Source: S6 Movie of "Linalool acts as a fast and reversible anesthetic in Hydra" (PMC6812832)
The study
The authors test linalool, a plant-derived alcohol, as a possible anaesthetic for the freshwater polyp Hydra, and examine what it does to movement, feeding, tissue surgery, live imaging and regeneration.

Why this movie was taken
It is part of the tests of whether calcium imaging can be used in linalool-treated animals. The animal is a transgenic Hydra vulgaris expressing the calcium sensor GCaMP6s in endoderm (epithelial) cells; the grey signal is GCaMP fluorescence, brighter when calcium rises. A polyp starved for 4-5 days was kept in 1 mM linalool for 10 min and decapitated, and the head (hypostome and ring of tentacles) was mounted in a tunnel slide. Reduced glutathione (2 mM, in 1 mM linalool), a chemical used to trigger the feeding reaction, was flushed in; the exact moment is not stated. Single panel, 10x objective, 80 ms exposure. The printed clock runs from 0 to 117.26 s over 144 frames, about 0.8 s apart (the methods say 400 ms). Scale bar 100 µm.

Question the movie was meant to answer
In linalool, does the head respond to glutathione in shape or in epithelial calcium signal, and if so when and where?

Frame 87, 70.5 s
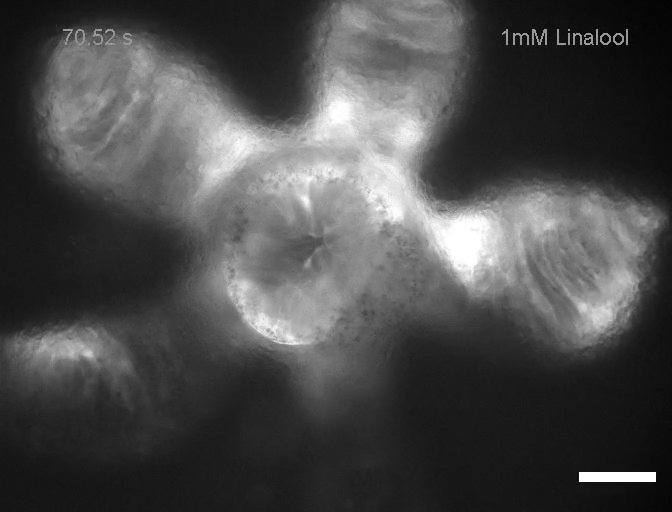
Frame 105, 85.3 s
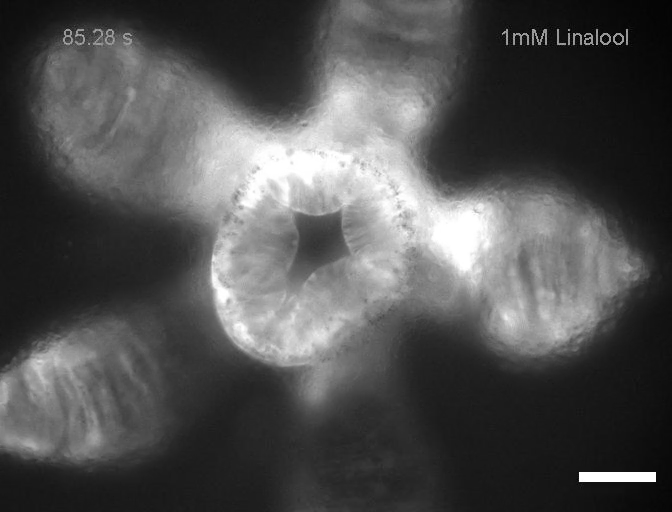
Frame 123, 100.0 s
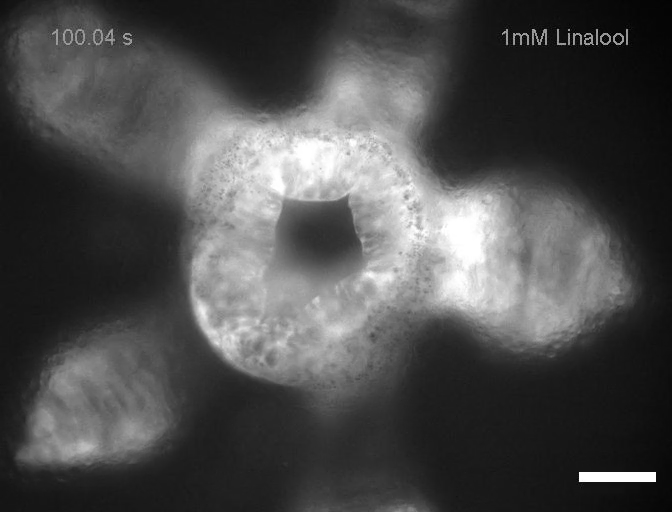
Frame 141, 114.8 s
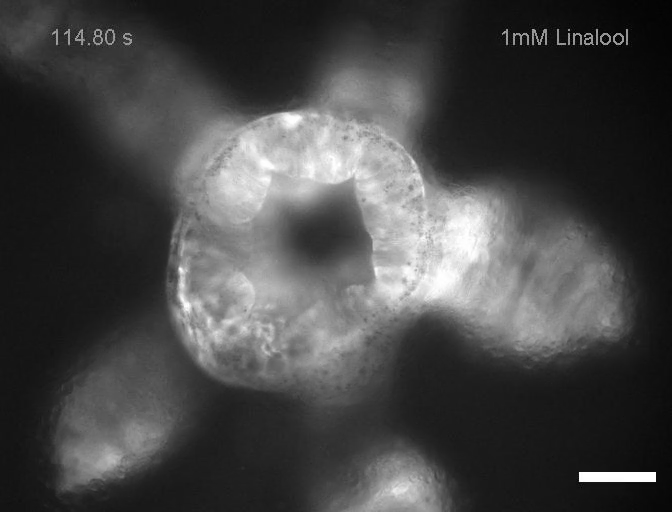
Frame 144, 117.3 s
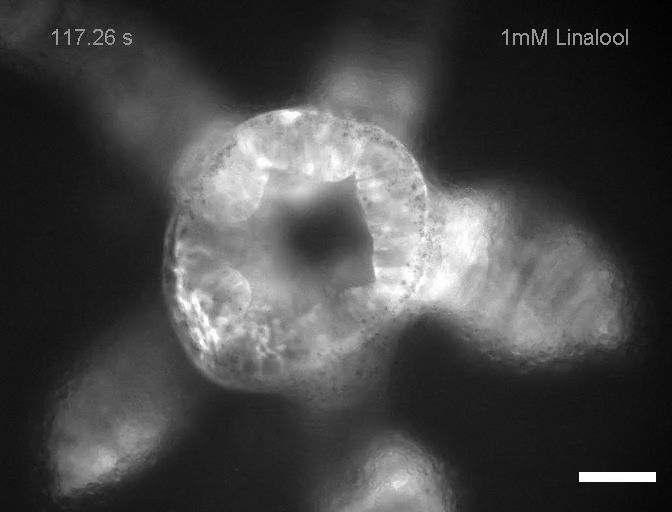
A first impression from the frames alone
The mouth parts with four corners in a head with five visible tentacles, and the clearest corners persist. Seen: five tentacle directions are visible, yet the gap has four corners between convex lobes by 77-86 s. The two corners on the side of the bright tentacle bases can be followed as the gap widens, moving apart without new corners forming between them. Inference: the corners may be fixed weak lines or fold boundaries in the endoderm, and their number is not simply set by tentacle number. The notes report the four corners but not the mismatch or the persistence. Uneven pull or tilt could hide a fifth corner, particularly at the lopsided side.

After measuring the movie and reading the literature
Four-cornered Hydra mouth later loses its clear count
As one anaesthetised Hydra head opens its mouth, the gap first shows four corners, but as it widens the left side fades out of focus and appears to split in two, so the claimed mismatch with its five tentacles cannot be upheld from this single flat view.

The tests that would settle this finding, a three-dimensional view, repeated opening of the same head and labelled cell borders, cannot be run: there is one head and one opening. A test I could run, whether clefts line up with tentacles, gave no support.

When this linalool-treated head responds to glutathione, its mouth does not open as a round hole. A small dark gap appears at frames 92-94 (about 75 s), and by 95-97 it has four corners between inward-bulging lobes. Five tentacles are found in 7 of 7 frames tested. So far the first reader saw correctly. Two of the four corners, those flanking the top lobe, can be followed securely to the end, separating smoothly from 37 to 85 px with no new corner between them. The lower-right corner lasts by eye, but my automatic position for it fails from frame 113, and the lower-left slit blurs. Repeated frames and saturation are not the cause.

The mismatch with tentacle number is not secure. The left lobe is one smooth curve at frames 102-112, but by 133-144 it is seen as two outlined bulges with a blurred break. Edge contrast across its middle falls from 74 at frame 112 to 12 at 138, while the right lobe, measured the same way, stays between 86 and 108 to frame 140. The loss is therefore local. It is also gradual, the lower bulge is only weakly sharp, and the texture profile shows no clean dip. A real fifth cleft is my preferred reading, at about 60%; one lobe sinking out of focus is the main rival, at about 30%. Either way a single tilted slice cannot certify four.

Nor can five lobes be tied to five tentacles. One cleft per sector occurs in 40 or 76 of 81 trial centres, depending on how the tentacle axes are drawn, but random rotation produces it just over half the time. Fold boundaries, weak lines and fixed cells at the corners are untested.

Neither other movie opened shows an open mouth. The source paper says only that mouths open and calcium waves occur. Its figure of another open mouth, a projection, is a smooth oval, so corners are not always seen. The nearest paper I could open describes Hydra rupture holes that start as cracks along cell junctions and round up. The most relevant one, on mouth opening itself, could not be read, so absence from print is not claimed. What remains is a modest observation in one head, without its headline.

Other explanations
1. The left lobe is one lobe whose middle sinks out of focus. For: gradual contrast loss, blurred middle. Against: each bulge has its own rounded outline curving into the break. About 30%. The count of four is still insecure, since the lower-left corner is itself a blurred slit.
2. True four-cornered mouth with fixed weak lines (first reader). For: four corners about frames 95-118; TL and TR persist. Against: the later apparent split. Cell identity at the corners was not tested. About 10% (overlaps rival 1).
3. A new fifth fold made by stretching. Cannot be separated from a hidden pre-existing one; the smooth left edge at frames 102-112 allows it. About one third of the best explanation.
4. Corners are ordinary stress points of a tearing edge. PMC11925399 describes rupture cracks along cell junctions that become round in under 1 min. Here two corners last 38 s by the printed clock, which does not exclude it. About 20%.
5. Lobes are set one per tentacle: not supported. One cleft per sector in 40 of 81 or 76 of 81 trial centres, depending on how tentacle axes are taken, but random rotation gives it in 51% or 57% of cases.
6. Repeated frames or saturation: rejected.

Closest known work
Nearest opened: PMC11925399 (passages). It says rupture holes in regenerating Hydra start as cracks along cell junctions and round up in under 1 min, and likens this to adult mouth opening by tearing at a defined place. Same: an edge opening in Hydra epithelium. Differs: regenerating tissue, smooth holes, no lobes or corner count. 
PMC6812832 (source, opened): same preparation; its other open mouth is a smooth oval.
PMC10942621 (passages): endoderm reaches the surface at the mouth; no opening shape.
Not readable: PMC4788721 (Carter et al. 2016, Dynamics of mouth opening in Hydra), the most relevant paper, and PMC6818176. From memory only, a lead: older anatomy describes folded hypostome endoderm, and a later study treats the symmetry of mouth opening (one search did not find it).
Left as new: at most that in 1 head the early gap has four corners, two of which last 38 s. Whether that is already in the unreadable papers is unknown.

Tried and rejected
Cleft-to-tentacle matching: my first reading by eye gave one cleft per sector; with measured peaks it fails at the original centre, depends on centre (40 or 76 of 81) and is matched by 51-57% of random rotations, so it is dropped. Polar contour of the whole gap: good on top and right, fails on the blurred left and bottom from about frame 109, so no automatic corner count. BR position unreliable from frame 113. Fine-texture profile of the left lobe: no clean dip. Left-column kymograph: dark band confounded by shading. Guessed paper ids gave nothing relevant.

